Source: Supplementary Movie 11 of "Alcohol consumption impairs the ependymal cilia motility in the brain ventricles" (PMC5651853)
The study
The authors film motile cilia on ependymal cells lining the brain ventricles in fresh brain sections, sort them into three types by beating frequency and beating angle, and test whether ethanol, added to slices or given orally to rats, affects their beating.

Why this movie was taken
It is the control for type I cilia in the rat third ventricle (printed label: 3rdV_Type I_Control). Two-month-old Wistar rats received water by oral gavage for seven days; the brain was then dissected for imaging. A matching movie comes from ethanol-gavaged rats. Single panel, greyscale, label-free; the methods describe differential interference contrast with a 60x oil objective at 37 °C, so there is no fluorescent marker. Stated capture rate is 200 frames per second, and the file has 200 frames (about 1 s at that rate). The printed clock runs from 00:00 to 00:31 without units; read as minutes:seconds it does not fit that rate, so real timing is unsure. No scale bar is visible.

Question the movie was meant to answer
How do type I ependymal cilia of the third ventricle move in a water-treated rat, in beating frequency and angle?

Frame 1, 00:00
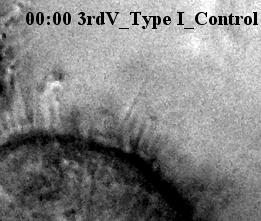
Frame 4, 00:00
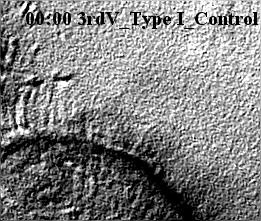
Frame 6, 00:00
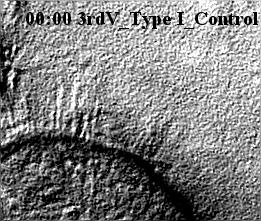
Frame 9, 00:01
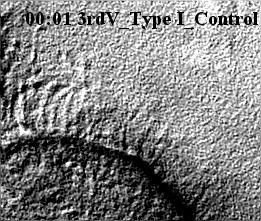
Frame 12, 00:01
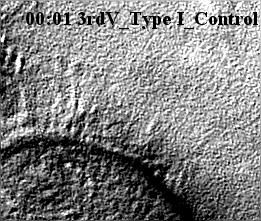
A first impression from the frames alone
Adjacent tufts keep rates near 34-37 and 63 Hz, a ratio that drifts instead of locking at 2:1. Earlier measurements gave 33-37 Hz for the crest tuft and 62-64 Hz for its neighbour, at the stated capture rate. When the crest quickened, the ratio fell from about 1.9 to about 1.7. A second harmonic of one shared beat, or a 2:1 hydrodynamic lock, would have kept the ratio at 2. Cilia within reach of each other's flow therefore seem to run at independently set rates, which is inference. Two cilia sets beating in antiphase near 31 Hz could still mimic 63 Hz, because only about three frames cover each fast beat.

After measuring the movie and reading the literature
Neighbouring cilia tufts keep separate, drifting beat rates
In one movie of one stretch of rat brain-ventricle wall, three neighbouring tufts of cilia beat at about 35, 63 and 30 strokes per second and drift differently, and the 63-per-second tuft shows no sign of being slower beating counted twice.

What cannot be tested here comes first. There is no faster recording, no cell outline and no isolated tuft, so which cell each tuft belongs to, and whether the tufts influence each other weakly, stay open. The sample is one movie of about one second.

Within that limit the first reader's observation holds. The tissue shakes at 18.8 Hz with multiples near 37, 55 and 74 Hz, so I registered the frames. Three lines map to three tufts: the crest tuft near 35 Hz, the one just past it at 63 Hz, and a third down the slope at 30 Hz. In 0.9 s they complete 31.7, 56.95 and 27.2 cycles, and the halves of each tuft agree within 0.04 cycle. As the crest tuft quickens to 38 Hz the ratio falls from 1.90 to 1.63, then recovers to 1.79. All three tufts wander by 3.6-4.5 Hz; a constant tone in the same noise wanders by at most 1.4 Hz. Twice the crest phase gains 6.5 cycles on its neighbour, so this pair is not locked at 2:1.

The main worry was two antiphase groups near 31 Hz. No half-rate motion is found (0.73; null maximum 1.66). The same test recovers the true beat from the other two tufts, and detects a synthetic antiphase pair displaced by four pixels, marginally at two, and not at all when the groups coincide. Single frames show the tuft upright every three or so frames.

Against a sweeping reading: the 63 and 30 Hz tufts stay near 2:1 in the last 0.3 s; the 63 Hz map extends over the slope; and in the other third-ventricle movie with clear patches, at 55, 62 and 72 Hz, the rates are steady. Unlike rates are clear in 1 of 5 other movies, and drift against a neighbour in none.

So absence of a lasting 2:1 lock in this pair is shown. Independence, separate cells and the cause of drift are inference.

The paper counts one rate per movie, and its text and Figures 1-4 show no tuft differences. By its frequency rule, two of three tufts in this 'type I' movie are type II. Frequency patches with local synchrony are known in zebrafish nose and brain, and slip between mismatched flagella in Volvox. This is a rat ependymal case of a known kind; its use is as a caution that one rate per recording depends on which tuft is counted.

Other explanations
1. Second harmonic of one shared beat: excluded. It needs M/L = 2 throughout; measured 1.62-1.91. About 1%.

2. 2:1 hydrodynamic locking of L and M: against it, 6.5 cycles of slip. About 4%. For M and R it is weaker: M/R spans 1.89-2.28 and crosses 2, with net slip -2.6 cycles but little change in the last 0.3 s. A brief episode there is not excluded.

3. Two antiphase groups near 31.6 Hz, or the same cilia crossing a site twice: about 6%. With tuft R plus its own half-beat-delayed copy, the fundamental's 99th percentile is 0.0-1.3 at 0 px offset (invisible), 11 at 2 px, 23 at 4 px and 30-32 at 6 px. M gives 3.3, inside its null of 3.0-8.3. By mean coherence the 2 px case (1.75) barely exceeds the null maximum (1.66), so the test is firm from about 4 px.

4. Aliasing (137 Hz seen as 63): not testable at 200 frames/s; far above the 36 Hz mean reported for rat ependyma at 37 °C. An alias of L's fourth harmonic would move about 18 Hz as L drifts; M moves 3.6 Hz. About 3%.

5. Tissue or stage vibration: its lines are at 18.8 Hz and multiples; M's is not, and results match with and without registration. About 1%.

6. Uneven frame timing: would shift all lines together; they move differently. About 1%.

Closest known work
Nearest: PMC9940908 (opened, passages), zebrafish nose and adult brain tela choroidea. Same: beat frequency is heterogeneous, in patches; cilia of one cell beat at a similar frequency; synchrony is local. Differs: zebrafish, patches stable over minutes. What is left as new: a rat third-ventricle example, seen side-on, with a near-2:1 pair whose ratio wanders within one second.

PMC4113993 (opened, passages): two Volvox flagella lock through fluid when close despite up to 10% mismatch, and drift beyond about two flagellar lengths. Same: slip between mismatched beaters. Differs: alga, and a much smaller mismatch.

PMC3555703 (opened, passages): rat ependyma, mean 36 Hz at 37 °C; says large detector apertures may cover cilia beating at different frequencies. No tuft-by-tuft time course seen.

PMC3626944 (opened, passages): rat ependyma and ethanol, four areas per strip; reports averages.

PMC3839296 (opened, passages): third-ventricle beat frequency under neuronal control; no neighbour comparison in the passages read.

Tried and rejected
37 Hz as twice the 18.8 Hz tissue vibration: rejected, as it strengthens after registration and maps to the tuft. M as a fourth-harmonic alias of L: rejected by the drift. Hidden antiphase groups by half-rate matched filter: nothing in M, positive in both controls, but blind to exact overlap. M's own second harmonic as an alias check: a faint mirrored line at 72-79 Hz is visible, but the matched filter is confounded by L's harmonic near 74 Hz, so it is not used; it could not separate 63 from 137 Hz anyway. Rate correlations between tufts (-0.2 to -0.3): too few independent drifts to show coupling or its absence.

